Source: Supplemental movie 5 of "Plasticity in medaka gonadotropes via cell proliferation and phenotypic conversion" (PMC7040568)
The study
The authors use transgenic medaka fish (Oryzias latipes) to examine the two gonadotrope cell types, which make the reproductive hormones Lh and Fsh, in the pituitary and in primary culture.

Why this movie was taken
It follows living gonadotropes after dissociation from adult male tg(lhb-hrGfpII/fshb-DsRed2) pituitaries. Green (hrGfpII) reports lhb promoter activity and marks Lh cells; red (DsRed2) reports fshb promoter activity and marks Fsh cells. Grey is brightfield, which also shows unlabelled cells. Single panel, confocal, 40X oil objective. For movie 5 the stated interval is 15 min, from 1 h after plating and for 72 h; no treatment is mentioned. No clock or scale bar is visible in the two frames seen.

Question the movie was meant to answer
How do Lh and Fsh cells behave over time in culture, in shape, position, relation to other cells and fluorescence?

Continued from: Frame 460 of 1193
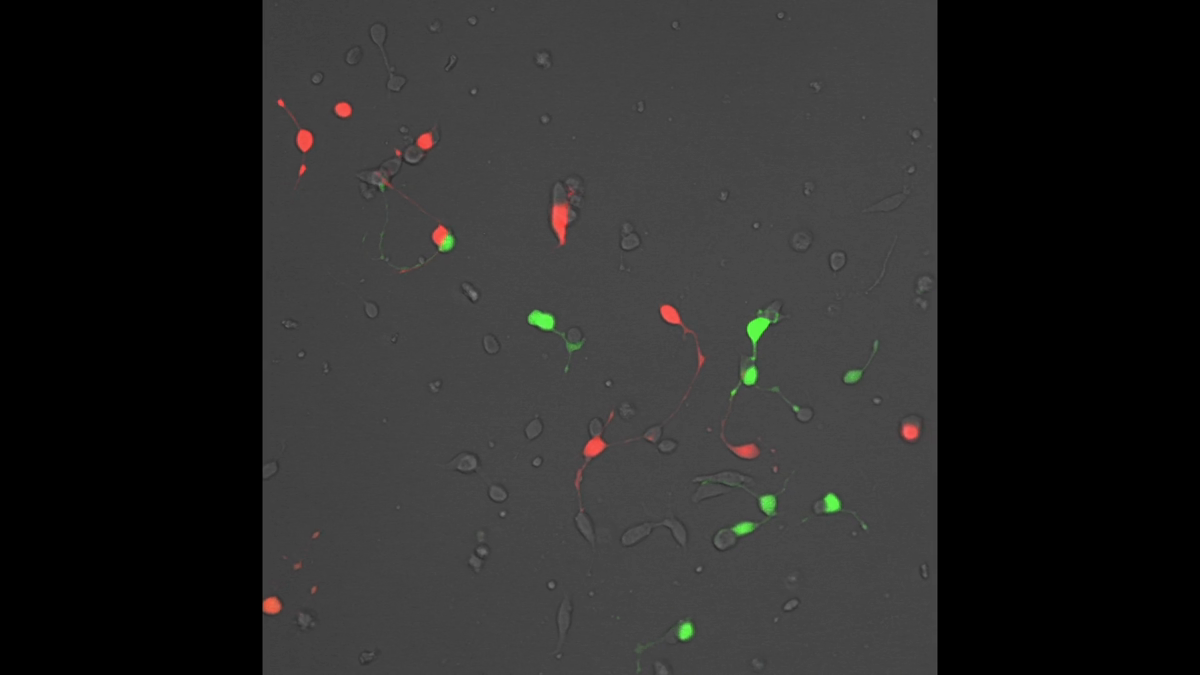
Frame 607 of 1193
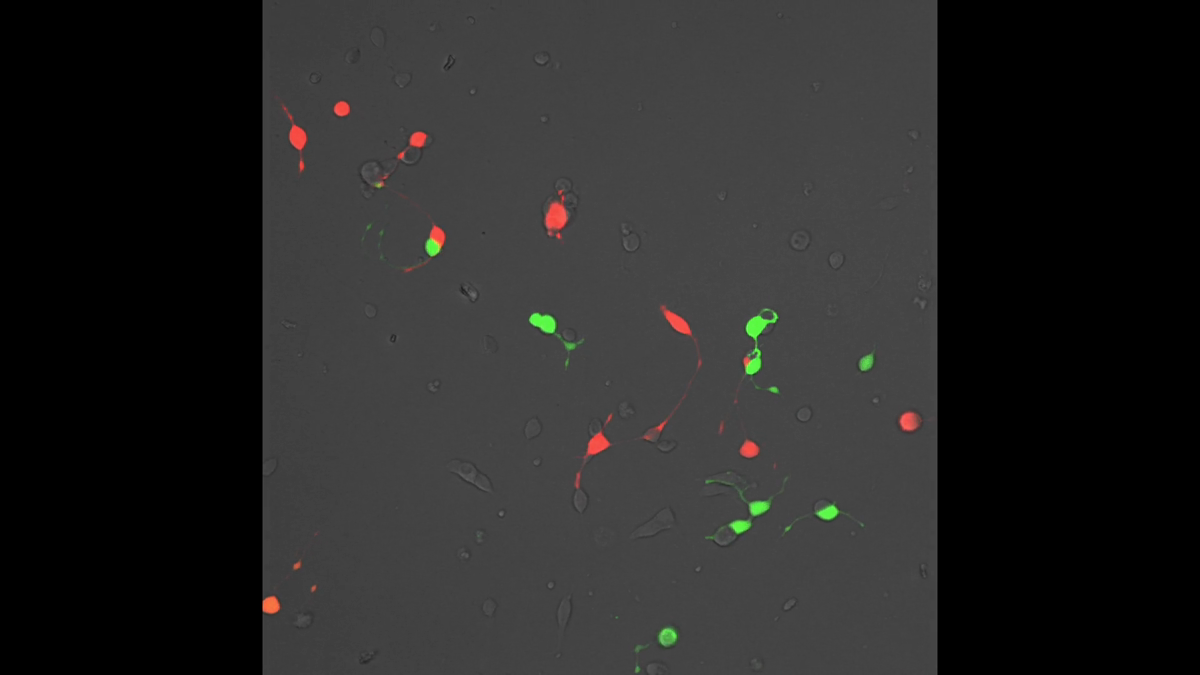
The gonadotropes are now wrapping unlabelled cells as well as reaching them. The curved Lh cell first pushes a branched arm along its neighbour, and late in the interval the arm bends into a near-closed loop around it. Its Lh partner forms a smaller loop beside it, while its side arm lets go of another unlabelled cell and shortens. Adhesion probably guides the membrane around the neighbour; engulfment is possible but not shown.

Fsh arms also build up at contacts. The arm reaching that partner swells against it as the Fsh body rounds up. Another Fsh arm thickens late and broadens on an unlabelled cell also reached by a second Fsh cell, suggesting cytoplasm moves along the arm.

The Fsh–Lh pair stays pressed together while swivelling, supporting adhesion. The spindle formed by the touching Fsh pair collapses early into two lobes, so that alignment was transient. The bottom Lh cell rounds up apart from its arm. Two linked unlabelled pairs also draw together, so body-to-body pulling is not gonadotrope-specific.

Late on, the edge Fsh cell's hrGfpII climbs again, more than the slight brightening of other cells explains. Other Fsh cells show no such rise, so lhb activation remains confined to it.

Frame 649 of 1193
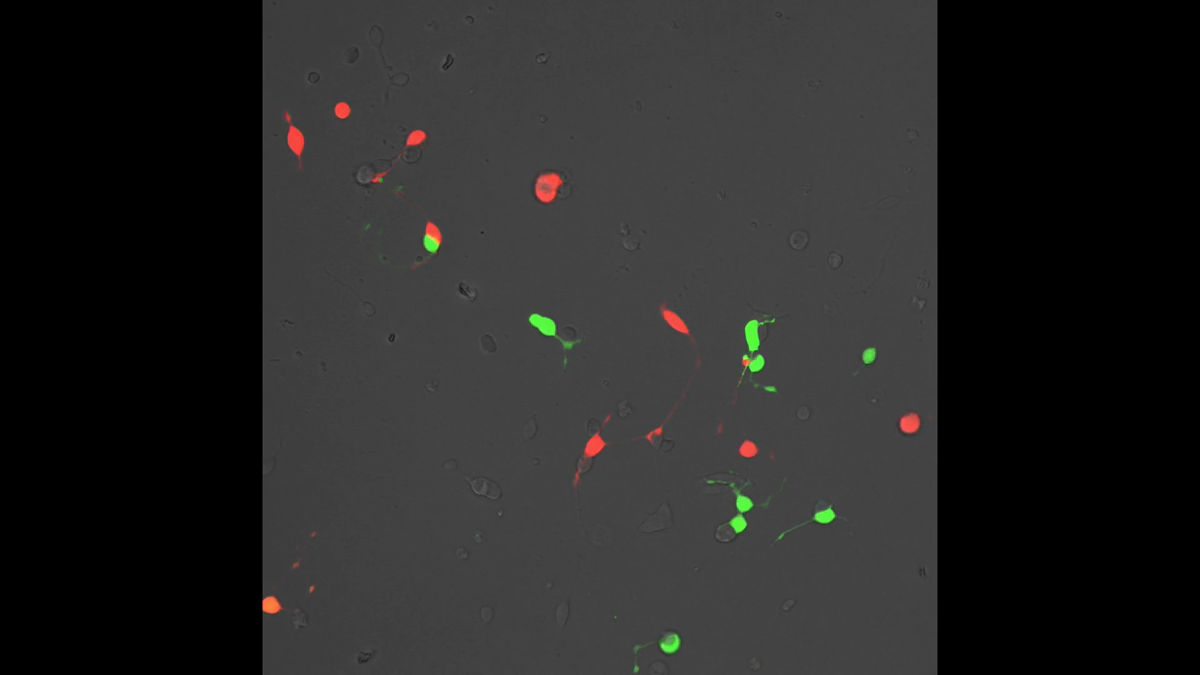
The Lh cells are closing distances between bodies, while their wraps around unlabelled neighbours prove temporary. The curved Lh cell's loop opens early into a thin branched arm, which argues against engulfment. The strand to its Lh partner then shortens and thickens, and late on the body stretches until the two meet, as expected if tension draws cytoplasm into an anchored bridge. Below them, two other Lh cells come together end to end. Another Lh cell strengthens one arm and loses most of the opposite one.

An unlabelled cell moves from the end of an Fsh arm up to the Fsh body, trailing a fine process. The arm's tip hardly retracts, so the arm probably serves as a track. In another Fsh arm, a swelling shrinks as the tip on the unlabelled cluster enlarges, suggesting cytoplasm flows outward.

The touching Fsh pair withdraws its beaded projections, shifts and rounds up as one mass. The Fsh–Lh pair holds. A fine strand reaching towards the bottom Lh cell suggests its arm was not fully abandoned. The edge Fsh cell's hrGfpII keeps rising as its DsRed2 levels off, a pattern that focus alone would not give.

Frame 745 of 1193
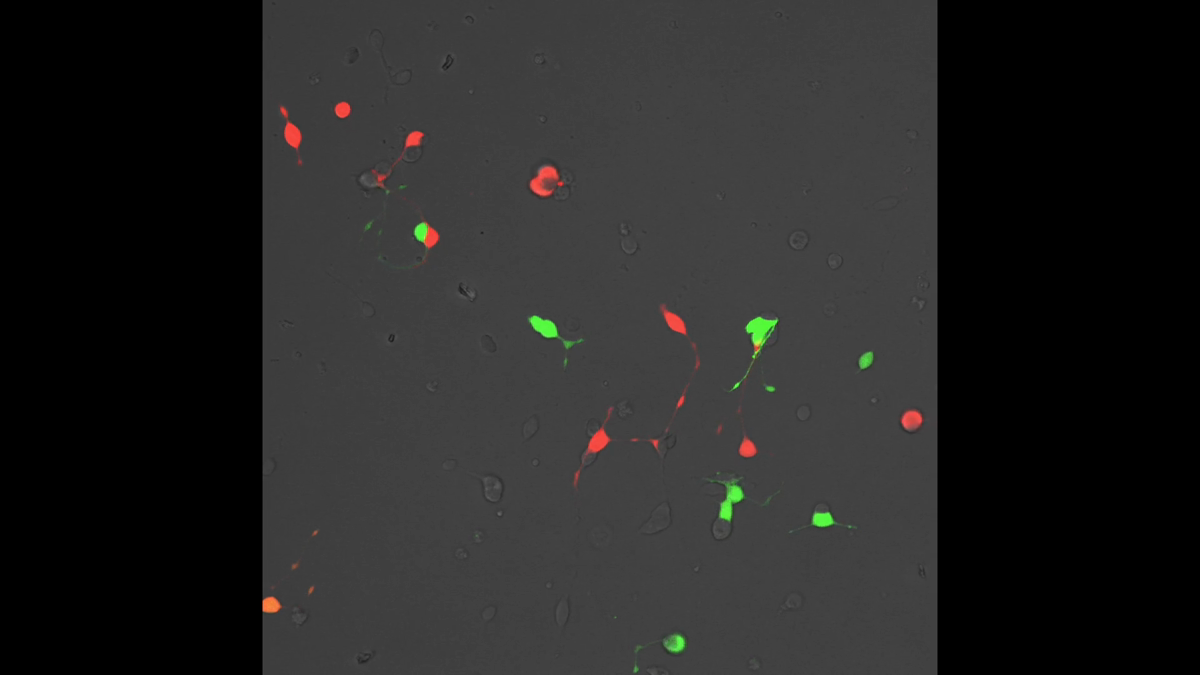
The Lh cells keep shortening their links, and the curved cell and its partner go from end-to-end contact to one compact mass. The partner first runs a new arm down along the Fsh arm that touches it, perhaps using it as a track. The curved body broadens against its unlabelled neighbour; then, late and quickly, the partner pulls up into it. The Fsh tip stays on the partner throughout as its own body tapers towards the arm, suggesting adhesion under tension; the mixed signal there is probably overlap, not fusion. The two lower Lh cells part to a thin neck, then rejoin broadly, so their bridge holds. Another Lh cell regrows its weakened arm as the stronger one thins, showing reversible polarity.

The Fsh–Lh pair swivels early, then settles, still pressed together. A swelling appears in a long Fsh arm and hardly moves, suggesting local accumulation. Similar swellings in medaka Lh cells need actin and microtubules and hold Lhβ (PMC7842944), so hormone storage is possible here.

The edge Fsh cell's hrGfpII climbs slightly further, then levels off at about nine times its starting level, with DsRed2 still strong. It probably has both promoters active, rather than having replaced one with the other.

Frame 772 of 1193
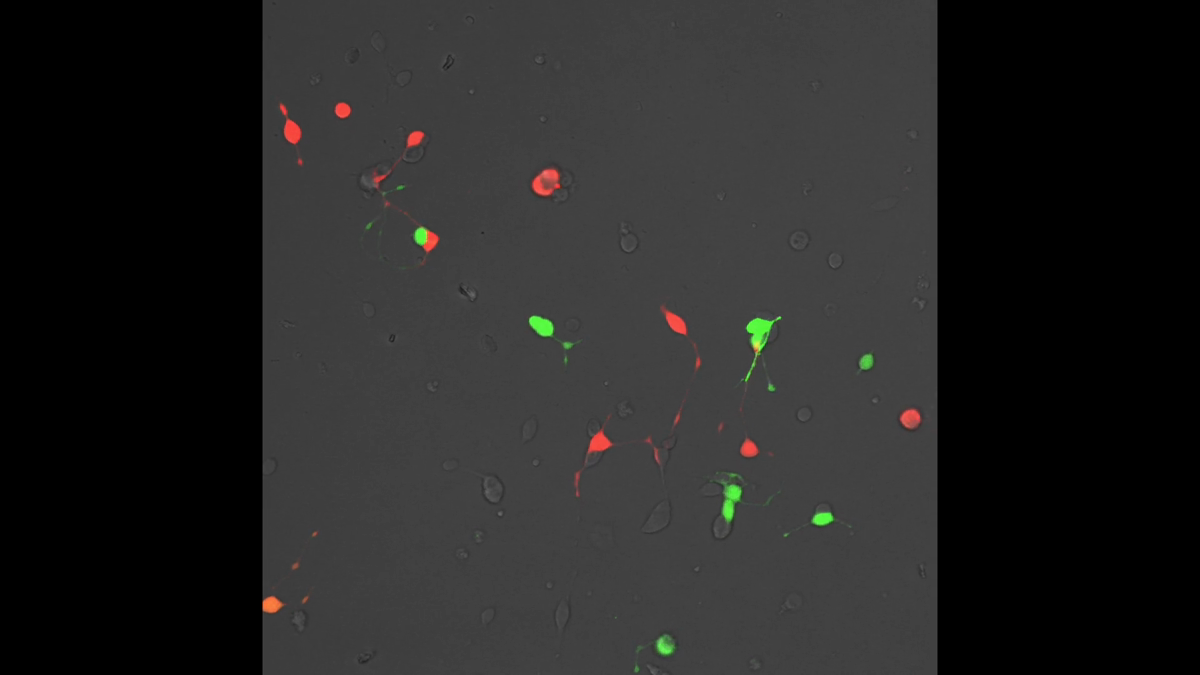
The gonadotropes are shifting material among existing arms more than making new links. In the Fsh–Lh pair, the Fsh arm to the unlabelled cluster becomes progressively clearer and carries a small swelling by the end, while its lower arm fades. Cytoplasm may be moving from one arm to the other, although focal height could contribute. The swelling in the long Fsh arm, previously almost fixed, moves late towards the far end, so the earlier idea of purely local accumulation now looks too narrow; transport is more likely.

The central Fsh cell's tip stretches along an unlabelled spindle, using it as a surface, and the lower Fsh cell sprouts a short side process. The dumbbell Lh pair compacts early. The curved Lh cell and its partner stay together as their lower arm shortens. The bottom Lh cell first tapers towards its arm, then shifts that way late, supporting continued attachment and pulling. Neither reporter shows a clear switch.

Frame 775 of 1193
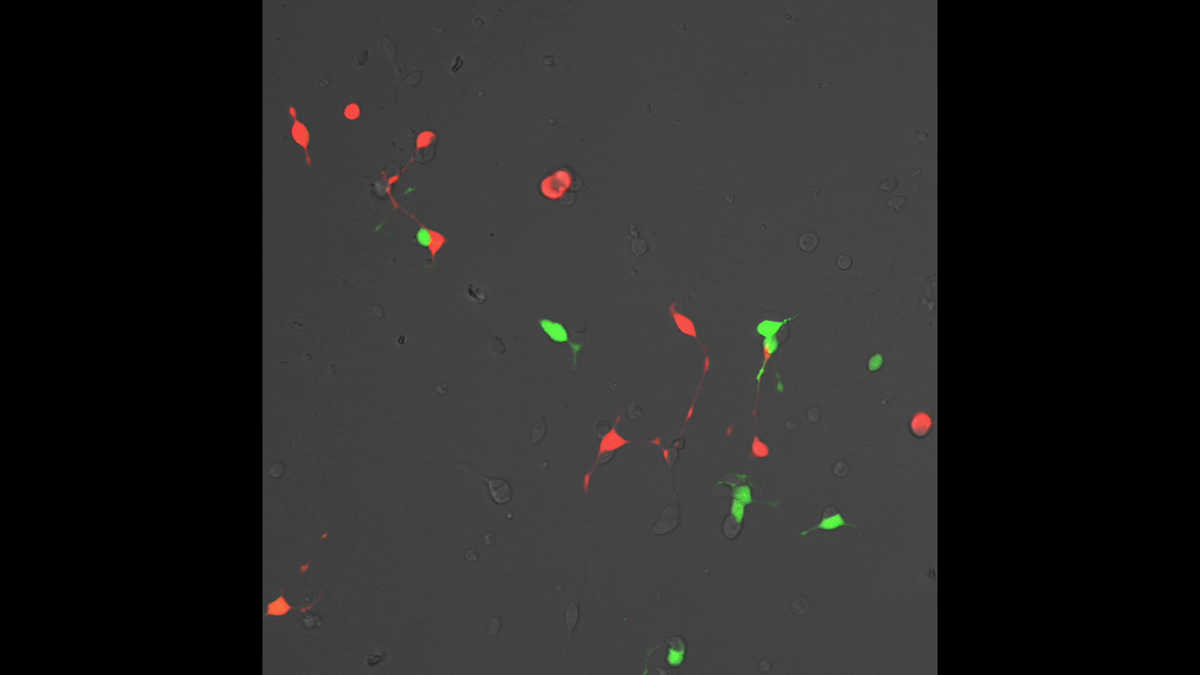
The gonadotropes keep their main partnerships, but most of the apparent remodelling cannot be taken at face value: the whole field shifts and the focal plane changes at once, so a refocus or a pause in acquisition is likely. The fine Lh arms near the unlabelled cluster fade to fragments while Fsh arms there sharpen, which does not show selective Lh retraction.

The new plane does clarify some contacts. The curved Lh cell and its partner now appear as two bodies joined at a neck, so calling them one compact mass was too strong. The Fsh tip is more distinct against that partner, supporting overlap rather than fusion, and its body tapers towards the arm, consistent with tension. The Fsh–Lh pair stays pressed together.

The bottom Lh cell's hrGfpII now fills only its lower part beneath an unlabelled cap, probably a neighbouring cell or a vacuole. The edge cell's mixed signal looks more DsRed2-rich, but hrGfpII also dims in several Lh cells, so promoter switching is not shown.

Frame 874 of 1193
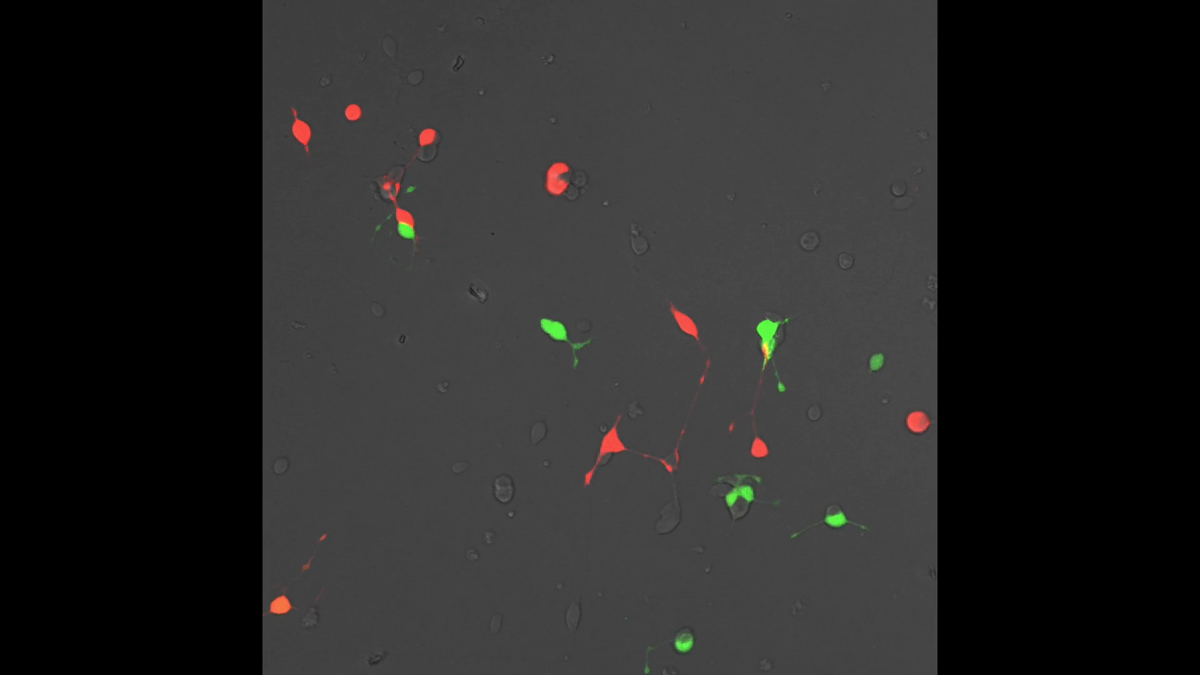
The Fsh–Lh pair now travels as a unit, the strongest sign yet that the two cells adhere. It holds its orientation at first, then swivels quickly until the Fsh cell faces the unlabelled cluster and the Lh cell lies behind it. Late on, the Fsh body moves along its shortening arm, apparently towing the Lh cell while a thin arm trails. An anchored tip and actomyosin contraction would explain this; the narrow band of mixed signal at their border is probably overlap, not fusion.

The two lower Lh cells shift from end-to-end to side by side, bending around an unlabelled cell. Swellings in the long Fsh arm shrink or move outward as its tip becomes more prominent, supporting transport. The curved Lh cell's partner withdraws its lower arm.

The bottom Lh cell rounds up away from its arm, so the earlier pull towards it was not sustained. The two unlabelled cells that drew together earlier remain a two-lobed pair with a thin tail, so unlabelled contacts also last. The edge cell stays mixed, with no clear reporter switching elsewhere.

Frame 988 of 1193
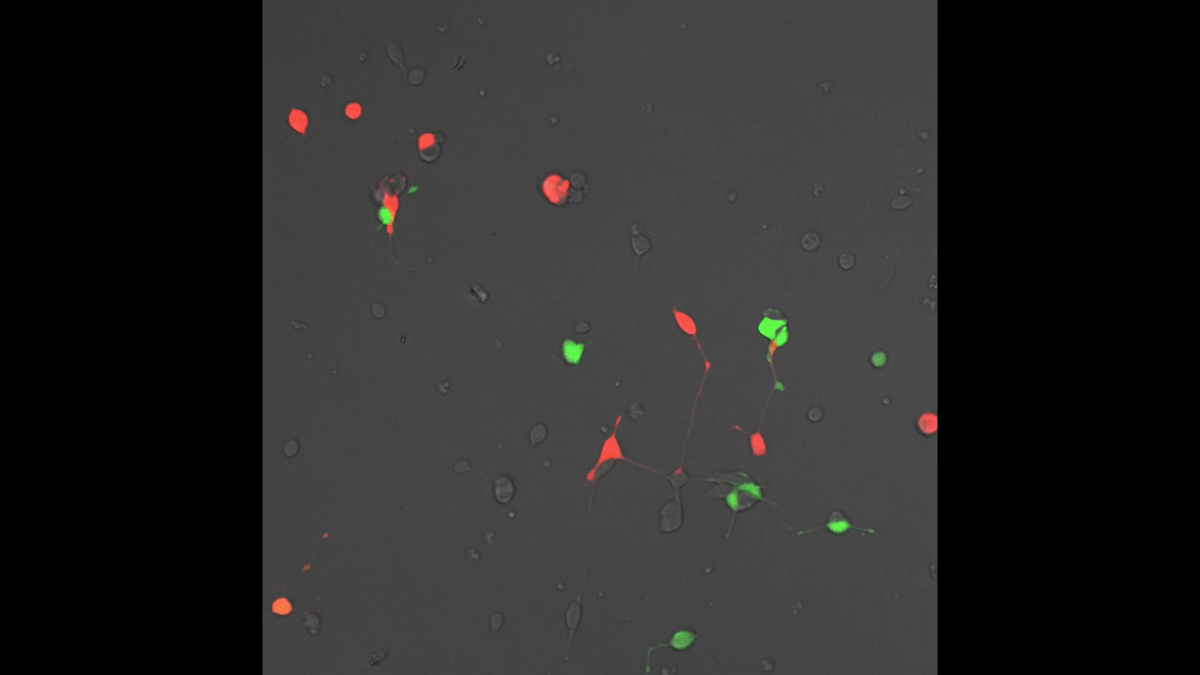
The central Lh dumbbell moves in two steps, as if anchored at both ends. Early on, its body quickly advances into its branched arm, absorbing much of it and leaving a thin tail. It then nearly stalls, and the tail disappears only late as the cell compacts, fitting tension at the front followed by delayed release of the rear.

The Fsh–Lh pair reaches the unlabelled cluster early. The Fsh cell then pushes a stout process past its partner, leaving the Lh cell at its side, so their adhesion holds but allows sliding. Late on, the Fsh arm to the curved Lh cell's partner is drawn sideways onto that Lh group's lower arm, suggesting they stick or pull together.

Other contacts weaken: an Fsh tip on an unlabelled cell thins, and the leftmost Fsh cell withdraws both arms. The bottom Lh cell elongates towards its arm again, with hrGfpII filling its body, so the earlier rounding was not lasting detachment. The two-lobed unlabelled pair compacts but keeps a border between its lobes, as expected of two cells held together. The edge cell stays mixed, with no clear reporter switching.

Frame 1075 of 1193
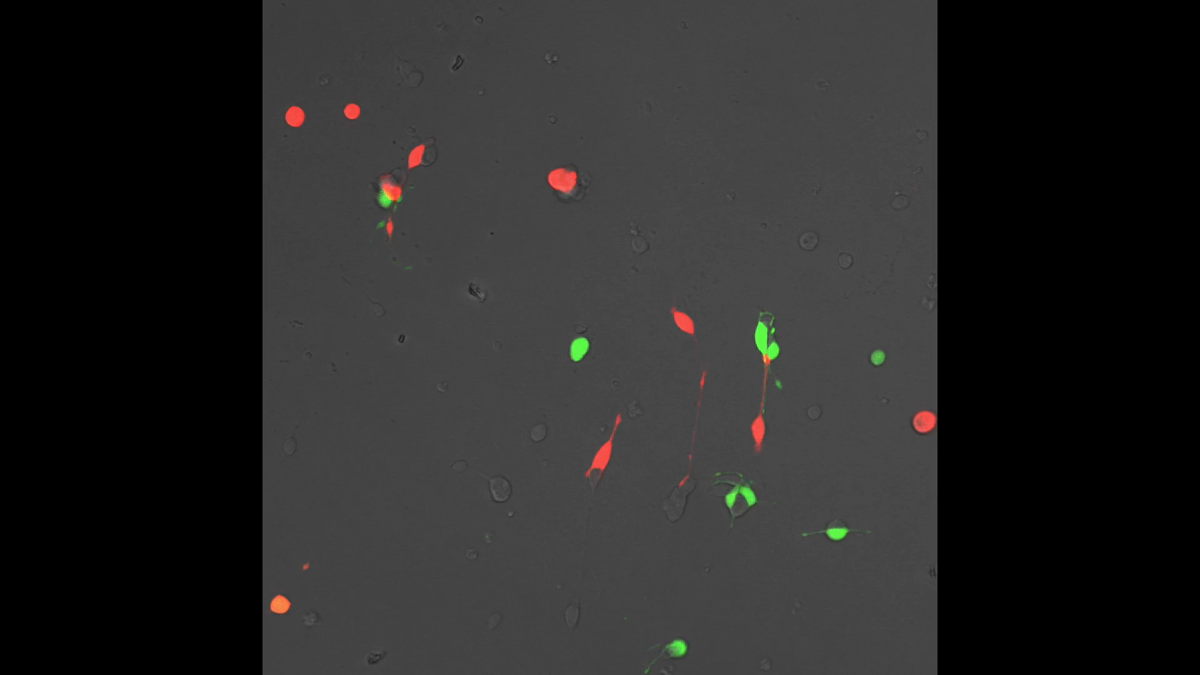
The Fsh cells are losing some arms and pulling harder along those that remain. The central Fsh cell keeps its three-cornered shape until late, then its arm to the unlabelled cell disappears and the body quickly narrows into a spindle between its other two ends. Such recoil suggests that the lost arm was holding that side out under tension. The second Fsh arm on the same unlabelled cell loses its kink later, leaving a stretched swelling and a gap near its body; this may be extreme thinning or breakage, though focus also varies.

The Fsh cell attached to the curved Lh cell and its partner elongates briefly, rounds, then becomes spindle-shaped late and moves towards them as the curved Lh body narrows along the same axis. Mutual pulling through an adhesive contact would explain both changes. Near the Fsh–Lh pair, another Fsh cell tapers and shifts towards the unlabelled cluster. The leftmost Fsh cell finishes rounding after withdrawing its arms. The edge cell stays mixed, with no clear reporter switching.

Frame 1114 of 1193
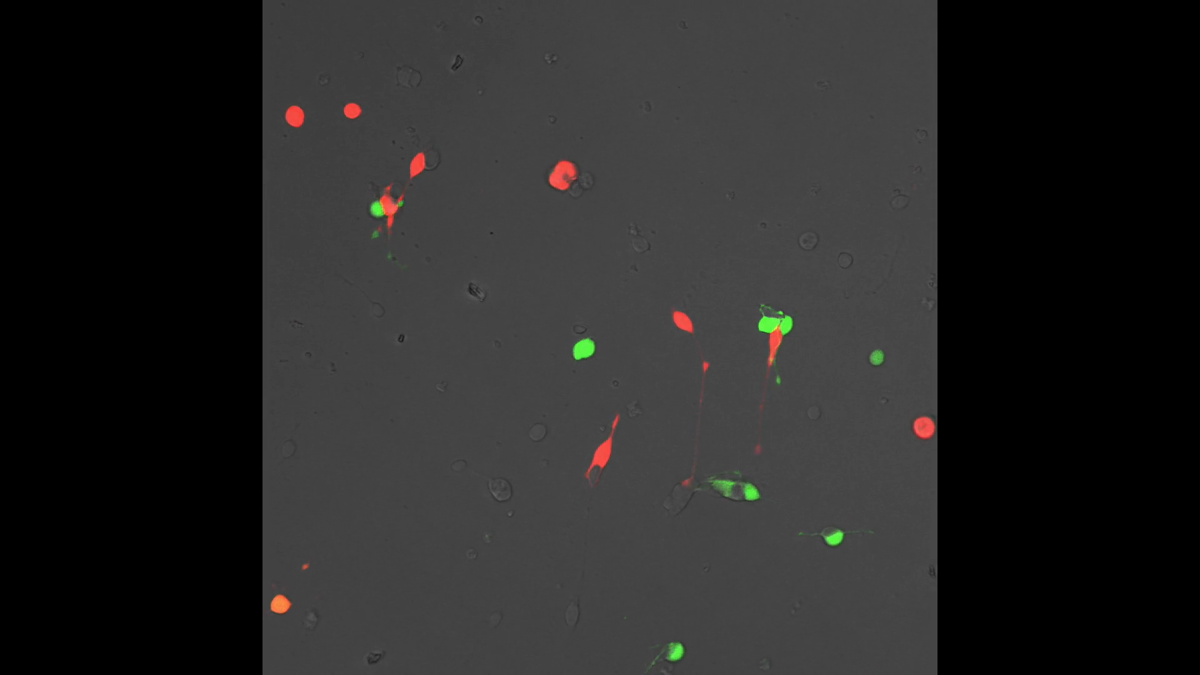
The Fsh cell attached to the curved Lh cell and its partner now pulls itself up its arm into direct contact with both. The Lh bodies begin rearranging first, shifting from end to end to side by side around the Fsh tip. The Fsh body then advances slowly, speeds up, and finishes wedged against them, leaving a thin arm and an anchored foot behind. Actomyosin shortening against an adhesive front, followed by release of rear grip, would explain this. It also means the earlier mutual pull ended mainly in Fsh movement.

The two lower Lh cells stop arching around their unlabelled neighbour and stretch into one elongated group, reaching the unlabelled cell at an Fsh arm's foot. In the Fsh–Lh pair, the Lh cell swivels to the side while the Fsh body extends into its lower arm.

One correction: the Fsh arm with the apparent gap is continuous to its body, so it had probably thinned, not broken. Neither reporter shows a clear switch.

